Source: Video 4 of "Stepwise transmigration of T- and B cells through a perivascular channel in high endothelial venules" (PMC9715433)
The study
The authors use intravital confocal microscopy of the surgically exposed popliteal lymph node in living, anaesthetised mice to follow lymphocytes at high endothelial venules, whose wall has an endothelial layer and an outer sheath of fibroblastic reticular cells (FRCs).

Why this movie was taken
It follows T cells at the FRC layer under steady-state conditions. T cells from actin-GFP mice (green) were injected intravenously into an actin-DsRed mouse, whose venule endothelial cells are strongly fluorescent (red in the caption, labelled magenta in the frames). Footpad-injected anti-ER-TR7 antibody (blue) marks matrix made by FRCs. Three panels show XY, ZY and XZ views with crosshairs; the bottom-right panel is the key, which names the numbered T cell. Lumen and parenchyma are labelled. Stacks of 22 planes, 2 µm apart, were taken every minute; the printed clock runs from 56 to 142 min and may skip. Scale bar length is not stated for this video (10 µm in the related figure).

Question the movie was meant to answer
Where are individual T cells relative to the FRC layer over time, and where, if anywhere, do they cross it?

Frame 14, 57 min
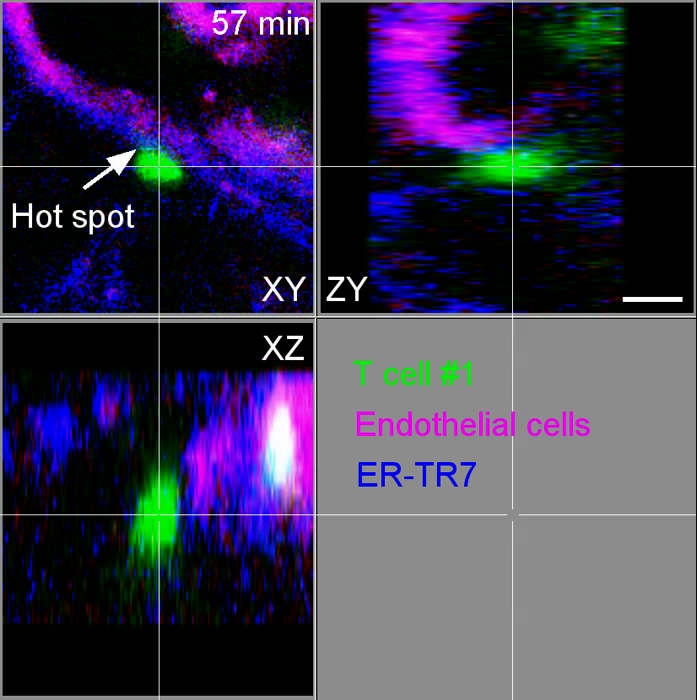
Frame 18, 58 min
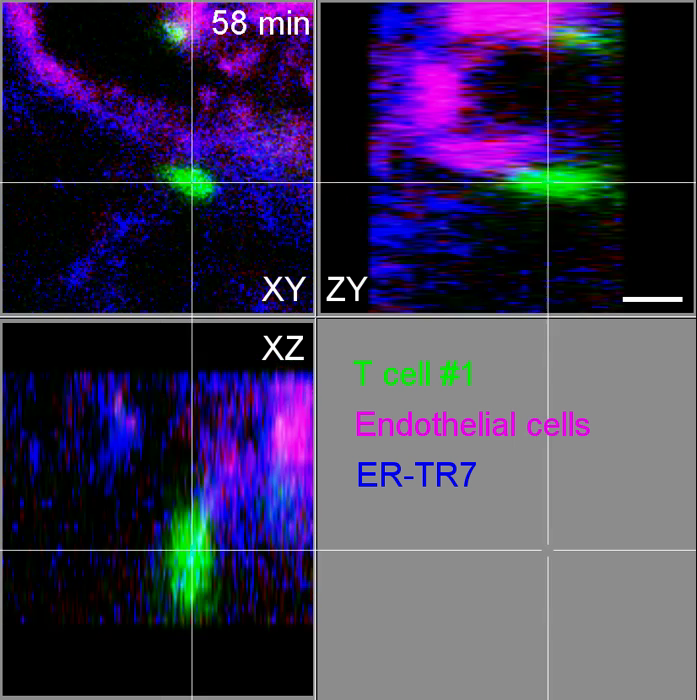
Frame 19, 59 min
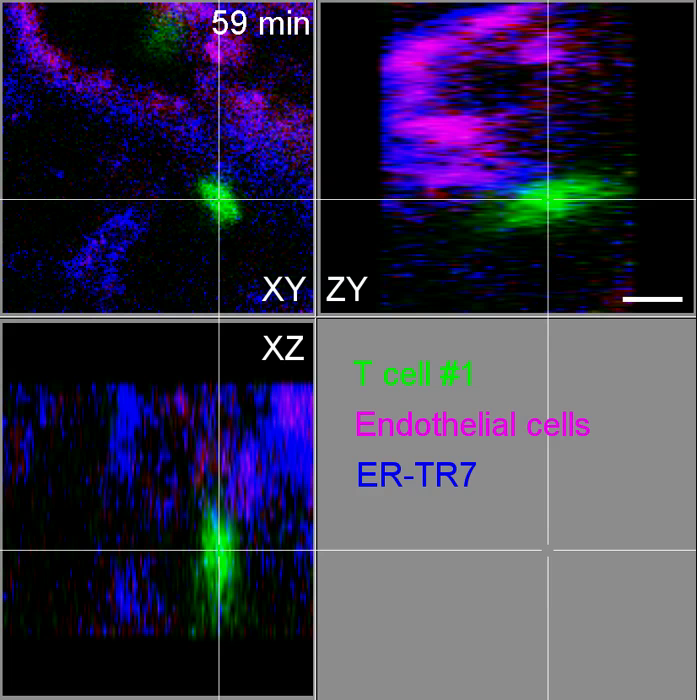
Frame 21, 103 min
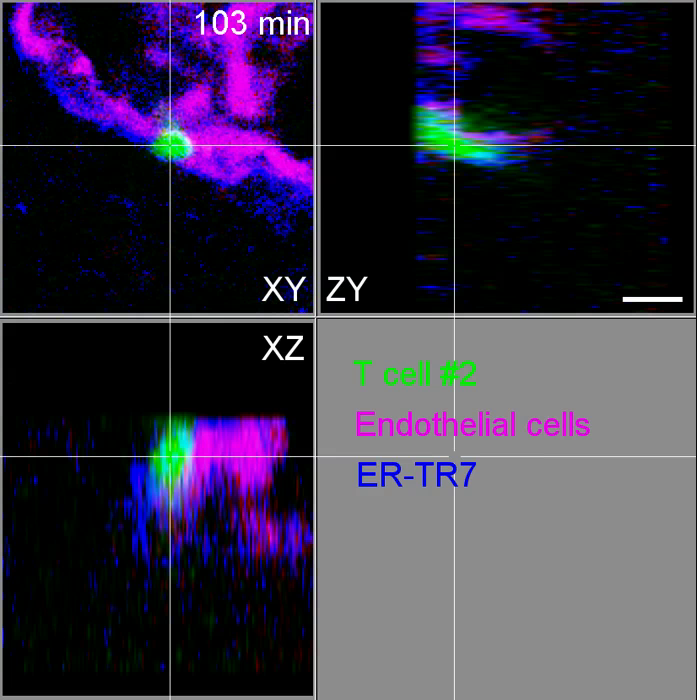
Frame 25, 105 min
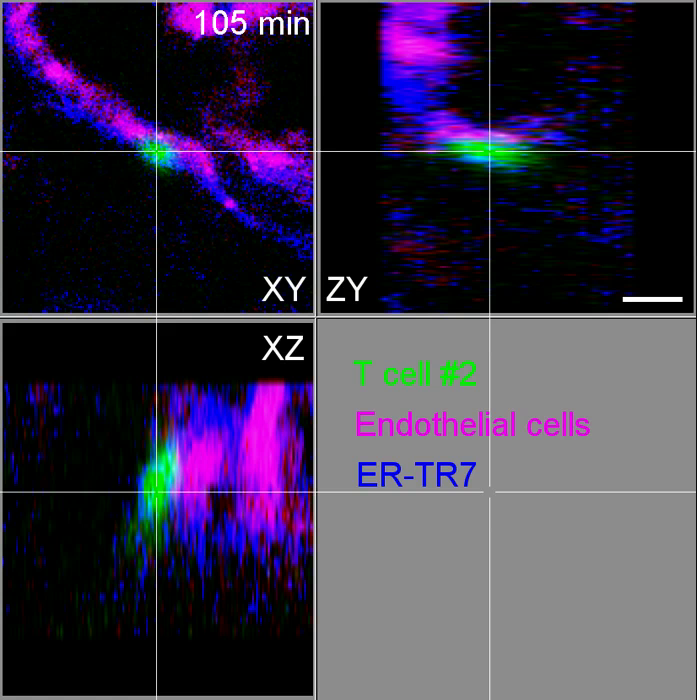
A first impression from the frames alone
All three exits may lie at a fork where ER-TR7 matrix peels away from the endothelium. Seen: beside each exit (57, 106 and 139 min) the wall appears to divide into an endothelial limb and a thinner ER-TR7-rich limb that runs obliquely into the parenchyma. The fork is clear at 105-107 and 139 min and faint at 57 min. Each T cell emerges next to the point of division. At 106 min XZ shows a small dark void outlined by ER-TR7 beside the cell. Established: FRC sheaths connect with the parenchymal FRC network. Inference: a sheath junction, where layers separate or overlap loosely, could provide a structural gap and explain a local exit zone without matrix digestion. The background names no anatomical correlate of the hot spot.

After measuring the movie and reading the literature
One matrix fork near one T-cell exit site
Three of three T cells followed in this movie leave a lymph-node vessel at one and the same spot, roughly 8-13 micrometres from a single place where its fibrous coat separates from the vessel lining, and they appear to cross where the coat is still attached, so the fork is nearby anatomy and not a demonstrated doorway.

T cells entering a lymph node must cross the endothelium and then a fibroblastic sheath. The movie shows three leaving through one 'hot spot' in the sheath. The first reader saw the ER-TR7 matrix fork away from the endothelium beside each exit and asked whether the fork could be the doorway.

What could not be tested comes first. A doorway claim needs strands mapped blind to cells, exits compared with random wall points, and a full stack to look for gaps. With one fork and one displayed plane per time point, none is possible.

The fork itself is partly confirmed. At 105-107 and 139-140 min a thin ER-TR7 strand continues obliquely from the left wall, with a dark pocket between it and the endothelial mass on the right. The split becomes deep at 25-26 µm along the straightened wall, though unevenly beyond that. It depends on plane: weak or missing at 103, 104, 108 and 109 min, ambiguous at 57 min. So it is clear at two of three marked exits.

Two facts weaken the reading. All three cells use one site, at 13.7, 13.9 and 13.4 µm: one fork seen repeatedly, not three coincidences. And they appear on the undivided wall, about 8-13 µm before the split, not in the pocket; the XZ void at 106 min does not hold the cell. With the cell gone, ER-TR7 at the exit matches its neighbours, in the plane of cell 2 and the next one. Against this, ER-TR7 is lower there while cells 1 and 3 are crossing, where arrow, crosshair and GFP overlap it. A fine gap is not excluded.

Other movies leave a weaker idea alive. In Video 6 B cells leave beneath an ER-TR7 arch; in the Video 7 inset cells leave in a notch beside a flap and strand. Video 8 has no fork at its exit, and the left-hand site in Video 7 has no clear strand. By eye that is 3 of 6 marked sites, 2 against and 1 unclear. Strands are common in the node, so chance is a full alternative.

The source passages read favour dendritic-cell coverage and do not mention forks; Figure 3 displays the strands without comment. Structural exits are known for neutrophils in inflamed venules (abstract), and reticular fibres are proposed lymphocyte paths. The 'exit ramp' paper could not be read.

Conclusion: one fork lies near one exit site. A role for it is not shown, and neighbouring anatomy is the likelier reading.

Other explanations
1. Strand insertions or sheath junctions help set exit sites by loose overlap or as an adhesive track (about 20%). For: in V6 three labelled B cells exit under an ER-TR7 arch (23, 29, 53 min); in V7 cells numbered 1-8 pass a notch beside an ER-TR7 flap and strand. Against: 3 of 6 marked sites only, V8 without a fork, and 8-13 µm distance in V4. Chance proximity untested.
2. Oblique section of a curved or branching venule explains the whole fork (about 15%; a likely contributor in any case). For: the endothelial mass merges with the strand side at 103 and 109 min and the wall is diffuse in deeper planes. Against: pocket and strand keep their place over five time points.
3. Splice or noise artefact (under 5%): repeated frames are held copies, but the fork recurs in separate time points.
4. DC-covered FRCs mark the exits, as the paper proposes; DCs are not labelled in V4, so it is untestable here and compatible with the other readings.

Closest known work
Nearest opened: PMC9715433 (source, passages and Fig 3): same cells and same hot spot; it proposes DC coverage. What is left as new is only the note that one ER-TR7 fork lies near this site.
PMC6456621 (opened, passages): neutrophil 'hotspot II' for leaving through basement membrane and pericyte sheath; cites exit through pericyte gaps or low-matrix regions. Same idea of a structural exit; differs in tissue, cell and inflammation.
PMC2933709 (opened, passages): reticular fibres as a lymphocyte pathway after the HEV, occasional gaps in FRC wrapping; fixed primate nodes, no exit sites.
PMC3448630 (abstract only): neutrophils use low-expression regions of venular matrix and pericyte gaps; not HEVs.
'Exit ramp' paper (source reference 11, described): not found by search and the id tried from memory was not available, so whether it links ramps to FRC fibres was not checked; it could already contain the weaker idea.

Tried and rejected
A perpendicular two-peak test was dominated by arrow, text and crosshair peaks and was not used. The first crosshair and stack-extent readout failed on several frames; a check fixes the crosshair, but its stack extents and absolute depths are contaminated by the grey key and labels, so only relative z steps are used, without drift correction. The valley test also responds to arrows and T cells below s about 20 µm, so there it is not read; it gives deep values at s 12-21 µm in frame 36 for that reason. A sheath gap at the exit was looked for and not resolved; a sub-resolution gap cannot be excluded. No randomisation test was possible with one fork in one field. V7 distances were not given in µm because the inset scale is unknown.

